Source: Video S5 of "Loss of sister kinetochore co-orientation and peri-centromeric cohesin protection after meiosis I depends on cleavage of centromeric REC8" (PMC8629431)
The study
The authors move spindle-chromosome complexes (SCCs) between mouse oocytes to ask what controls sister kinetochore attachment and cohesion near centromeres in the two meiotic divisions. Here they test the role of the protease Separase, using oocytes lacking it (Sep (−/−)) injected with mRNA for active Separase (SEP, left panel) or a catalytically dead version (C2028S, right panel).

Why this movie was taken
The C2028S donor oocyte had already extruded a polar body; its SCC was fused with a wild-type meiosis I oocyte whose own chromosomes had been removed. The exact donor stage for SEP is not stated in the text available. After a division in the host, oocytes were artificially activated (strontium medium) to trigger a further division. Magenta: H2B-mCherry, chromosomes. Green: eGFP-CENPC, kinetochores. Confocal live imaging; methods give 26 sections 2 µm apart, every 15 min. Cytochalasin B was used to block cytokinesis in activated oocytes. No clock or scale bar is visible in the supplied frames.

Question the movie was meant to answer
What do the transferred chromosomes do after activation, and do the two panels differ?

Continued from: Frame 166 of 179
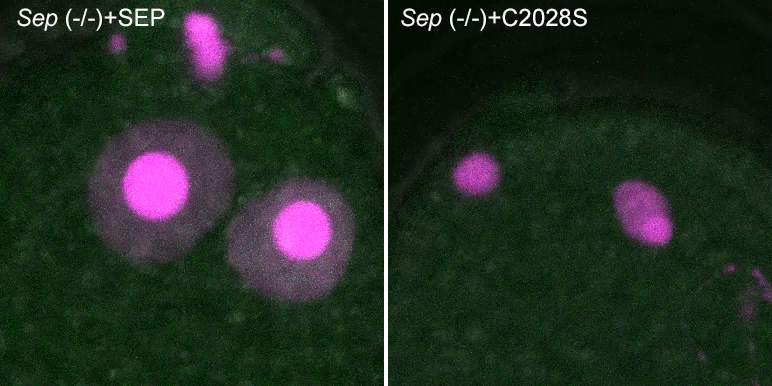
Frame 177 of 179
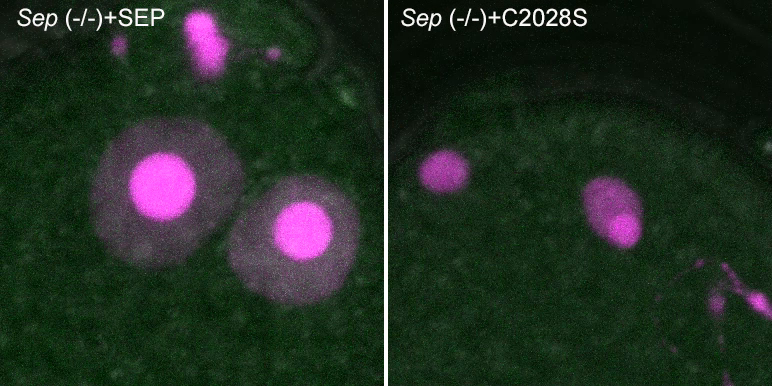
The C2028S oocyte's leading chromatin mass is becoming more nucleus-like: its H2B-rich body has sharpened further against a rest that paled slightly, while the whole mass lengthened by no more than about 3%. The body stayed distinct as polar-body chromatin brightened and then faded, so a passing focus change no longer explains it. Slow import with H2B gathering in a nucleolar precursor fits, but the body still bulges from the end, so a separate lobe or small nucleus remains possible. The round mass widened by roughly 3–6% and dimmed, without a core.

In the SEP oocyte, the nuclei widened by roughly 3–4% around nearly constant cores, and their envelopes now all but touch. The cores and the nuclear centres also came about 3–4% closer together, perhaps early apposition, though too little to call migration.

Both oocytes therefore divided their transferred chromosomes after activation, so active Separase in the C2028S donor was not needed for this last segregation in a wild-type host. They differ in the orderliness of anaphase and the pace of nuclear formation; one oocyte each cannot assign that to Separase.

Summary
Cohesin holds chromosomes together against spindle tension until Separase cuts Rec8; the exiting egg then rebuilds nuclei. Without a clock, times are frame numbers; the view changes once every five frames, so at 15 min per image the movie lasts about 9 h. Both oocytes began with condensed chromosomes and a separate set, probably in a polar body. The SEP oocyte held a metaphase plate by frame 6, entered anaphase between frames 11 and 16, and had two compact sets by 36, after a brief laggard. These merged into smooth masses by 46, swelled from about 56, and held spherical H2B-rich cores by 86. The nuclei kept growing until they nearly touched at 177, still separate. The C2028S plate opened into disordered clusters around 21 and split by 26, leaving a laggard that rejoined the nearer set between 46 and 61. One mass began to swell slowly from about 96 and the other from about 111; a brighter domain emerged in the first from about 146 and was a distinct body by 161–166.

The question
After activation, the transferred chromosomes in both oocytes divided into two sets and left M phase (frames 11–36; separated sets at 46). Catalytic activity in the C2028S donor was therefore not needed for this later division in a wild-type host. If the C2028S chromosomes were dyads, cohesion survived the host division and was then released, probably by host Separase; the movie does not report cleavage. The panels differ: C2028S anaphase was less orderly, its laggard persisted much longer, and nuclei formed much later. The movie answers partly. Division is clear, but CENPC foci never appeared, so equal sister separation is unproven. In a companion movie of the same paper, SEP dyads scattered as slender rods after a host division; here the SEP donor stage is unstated and the host division is not shown, so whether its plate held dyads or single chromatids stays open. Each condition is one oocyte.

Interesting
1. C2028S nuclei formed late and asynchronously: swelling began roughly 75–80 frames (about 4 h) after anaphase in one mass and about 90 in the other, against about 40 (2 h) in SEP. The delay is clear here; slow Cdk1/MAPK decline or poor envelope assembly is a guess, and the asynchrony points to some local control. More oocytes, kinase reporters and a nuclear import reporter would test this.

2. SEP cores stopped growing by about 136, then shrank by a few percent, while their nuclei widened by a further 13–17% by 177. Nucleolar precursor bodies may take up excess H2B until supply runs down. The growth difference is solid, their identity only probable; the core signal is saturated, so only sizes can be compared. Nucleoplasmin-2 or nucleolar staining, a DNA dye, FRAP and different H2B-mCherry doses would test it.

3. The C2028S laggard rejoined one set well after anaphase (46–61), so late rescue may prevent a micronucleus. Rejoining is fairly certain; whether residual microtubules or a chromatin tether pulled it is unknown, as is whether it reached the correct set. Tubulin imaging, nocodazole after anaphase, resolved CENPC foci and chromosome counts would help.

